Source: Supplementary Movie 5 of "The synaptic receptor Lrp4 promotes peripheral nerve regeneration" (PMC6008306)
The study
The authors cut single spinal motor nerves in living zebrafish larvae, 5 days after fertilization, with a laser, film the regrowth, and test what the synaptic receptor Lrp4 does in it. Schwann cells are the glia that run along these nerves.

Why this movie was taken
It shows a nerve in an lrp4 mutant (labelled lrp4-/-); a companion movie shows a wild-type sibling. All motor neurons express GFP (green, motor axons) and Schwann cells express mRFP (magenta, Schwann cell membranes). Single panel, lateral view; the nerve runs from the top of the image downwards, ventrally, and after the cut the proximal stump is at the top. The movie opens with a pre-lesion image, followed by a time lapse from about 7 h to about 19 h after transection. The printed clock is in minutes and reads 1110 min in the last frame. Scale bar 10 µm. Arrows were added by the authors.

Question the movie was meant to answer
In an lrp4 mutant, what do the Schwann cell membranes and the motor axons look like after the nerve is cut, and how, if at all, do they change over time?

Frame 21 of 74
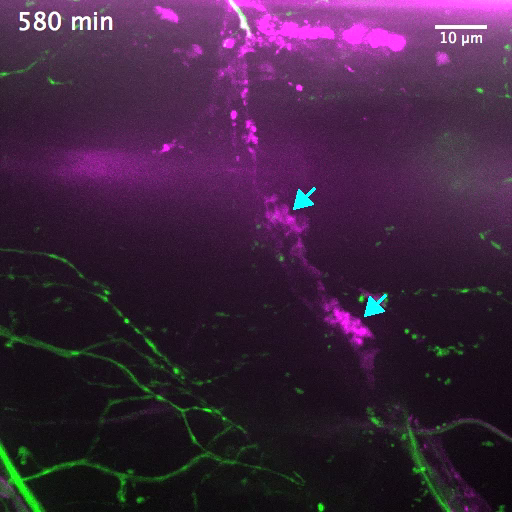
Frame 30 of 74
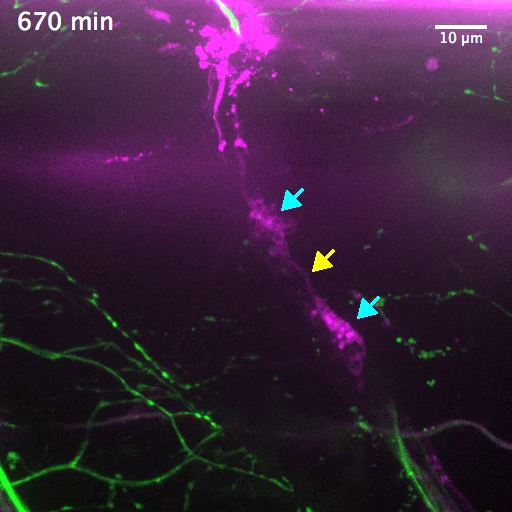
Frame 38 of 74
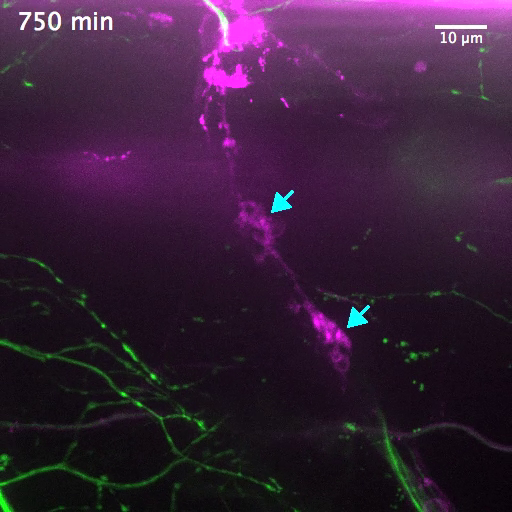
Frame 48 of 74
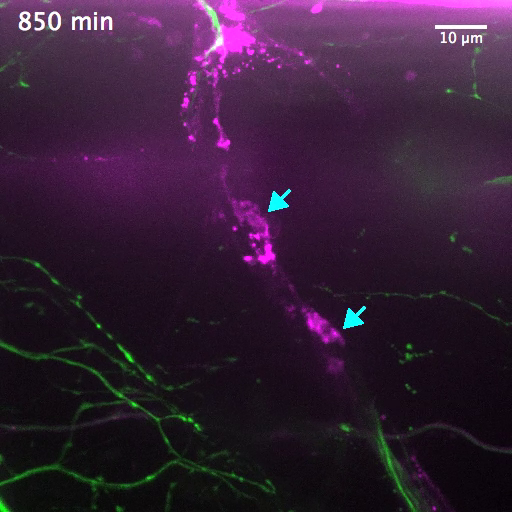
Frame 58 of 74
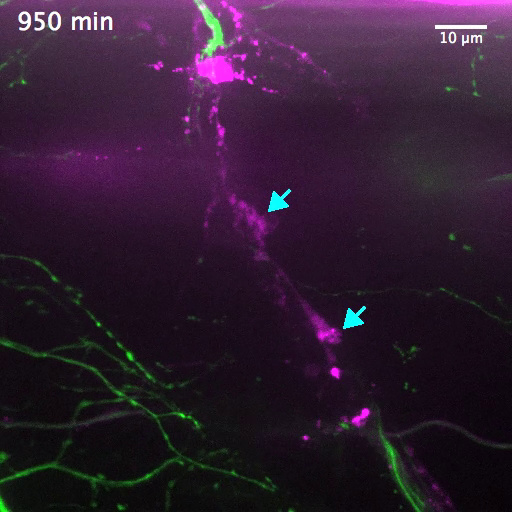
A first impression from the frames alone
Stump growth and quiescence follow the position of the mRFP-bright mass over several episodes. Seen: the early sprout shrinks at 520-580 min as bright bodies beside the stump string out toward it. The stump stays blunt at about 630-840 min, while the mass surrounds it. Thin sprouts show at about 850-920 min, when little bright material lies on the path below. They look dimmer at 940-980 min, when the mass sits just below the stump. Strong growth appears from about 1000 min, after the mass has left. The notes stress only the last step, and several episodes in phase are harder to dismiss as chance. Inference: a probable phagocyte may block, prune or clear the way for axons. Saturated mRFP signal could also hide thin axons, and the early retraction starts before full contact, so cause is not shown.

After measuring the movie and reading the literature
Bright cell mass and nerve regrowth loosely alternate
In one cut zebrafish nerve, the stump stays blunt while a bright mass of probable debris-eating cells sits on it and grows out strongly just after the mass leaves, but growth had already restarted beside the mass and one claimed step is largely an overlap effect, so a link is not shown.

What cannot be tested comes first: there is no macrophage marker, no ablation and no second nerve with a mass, and the one statistical test came out against a demonstrable link.

After a motor nerve is cut, axons at the stump probe the gap, withdraw, and later grow out. In this lrp4 mutant, mRFP-bright bodies travel along the muscle boundary, gather on the stump, and later leave down the nerve. The first reader proposed that growth follows this mass through several episodes. I aligned the frames and measured GFP below the stump and bright magenta pixels around it. Of five claimed steps, three hold as timing, one partly, one is not shown.

The early sprout shrinks at 530-580 min as bright bodies approach. The stump is blunt from about 570 to 820 min, during heavy occupation. The mass leaves between 980 and 990 min and GFP rises from 14,090 to 77,288 by 1030 min.

The middle steps are weaker. Sprouting resumes from 820-840 min, before the path is clear, with the mass still touching the stump. The dimming at 940-980 min is mainly overlap: the loss lies in rows the mass covers, GFP below it at 930-970 is no lower than at 900-910, and the green channel shows sprouts passing under it. The GFP trunk also widens from 7.7 to 13.1 px at 890-980 min.

Some measurements favour restraint. GFP below the mass declines from 4777 to 1813 between 930 and 980 min, so sprouts do not advance during that visit. Small bright bodies touch the early sprout as it shrinks, although the large mass arrives later.

The rank anticorrelation is strong (-0.72), but both signals drift slowly; against circular shifts it is unremarkable (p = 0.29), and mass does not predict growth rate. There is one arrival and one departure, in one nerve.

None of four other movies shows the relation. The one with the same labels, a wild type, has no comparable mass and its axons cross early. One wild-type nerve in Movie 2 shows a similar sequence with no such mass visible, though phagocytes could be unlabelled. Movies 1 and 3 lack the label.

The paper describes sprout dynamics but, in what I read, not this relation. The nearest opened paper counts extension and retraction without phagocytes; the most relevant nerve-macrophage paper could not be opened.

Inferred, about 65%: an ordinary timetable overlapping a phagocyte visit. Restraint by the mass remains possible and untested.

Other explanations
1. The mass restrains or prunes axons (about 18%). For: quiescence at peak occupancy; small bodies touching the shrinking sprout; no net advance and a late fall in GFP below the mass at 930-980; fast growth after departure. Against: regrowth and trunk widening during contact; sprouts not removed when the mass crosses them; n = 1 nerve.
2. The mass clears debris and so permits growth (about 12%). For: it leaves down the nerve track ahead of the thick axons (frame 62, and supplied sheets). Against: growth begins before it leaves; debris at the stump could not be measured.
3. Visibility alone (about 5% for the whole pattern; the best account of most of the 940-980 dimming). For: the loss is mainly in rows 45-74, which the mass covers; green inside saturated magenta is smoothed (median about 49-66 against background 42-47), so faint axons are degraded there. Against: bright processes show through; at 570-820 min, rows below about 85 are largely uncovered and also empty.

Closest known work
Nearest opened: PMC6396928 (keyword passages), same lab, nerve and labels; counts growth-cone extension (3.54) and retraction (1.08) events per 8 h in wild type, then sustained growth. Same: the axon sequence. Left as new: only the timing of a bright mass against it, in 1 nerve.
PMC3780720 (passages): lateral line nerve; leukocytes gather at the cut and clear axon fragments. Differs: no stump growth tied to cell position in the passages read.
PMC7957880 (passages): review; macrophage infiltration and phagocytosis after zebrafish motor nerve transection, independent of Schwann cells.
PMC3324096 and PMC4212066 (Rosenberg et al.): tried, not in the open collection; an earlier description there is not excluded.
PMC3177894 (abstract opening only): activated microglia inhibit axon growth and collapse growth cones in culture; central nervous system.
PMC11131297 (title and abstract opening only): macrophages within mouse nerve not necessary for enhanced regeneration.

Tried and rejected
First measuring script returned no output, replaced by a check. Drift: shifts up to about 35 px, corrected on static side branches. Repeated frames: frames 2-6 are the held pre-lesion image; the time lapse has no repeats. Bleaching: background green falls only from about 47 to 42 while late GFP rises more than tenfold. Saturation: rows below the mass and green-only views. The threshold-70 tip jumps on the beaded early sprout. Lag analysis of the first 24 frames peaked at -1 frame but too broadly to order cause and effect. Not run: a synthetic occlusion test on raw stacks, which are not available.

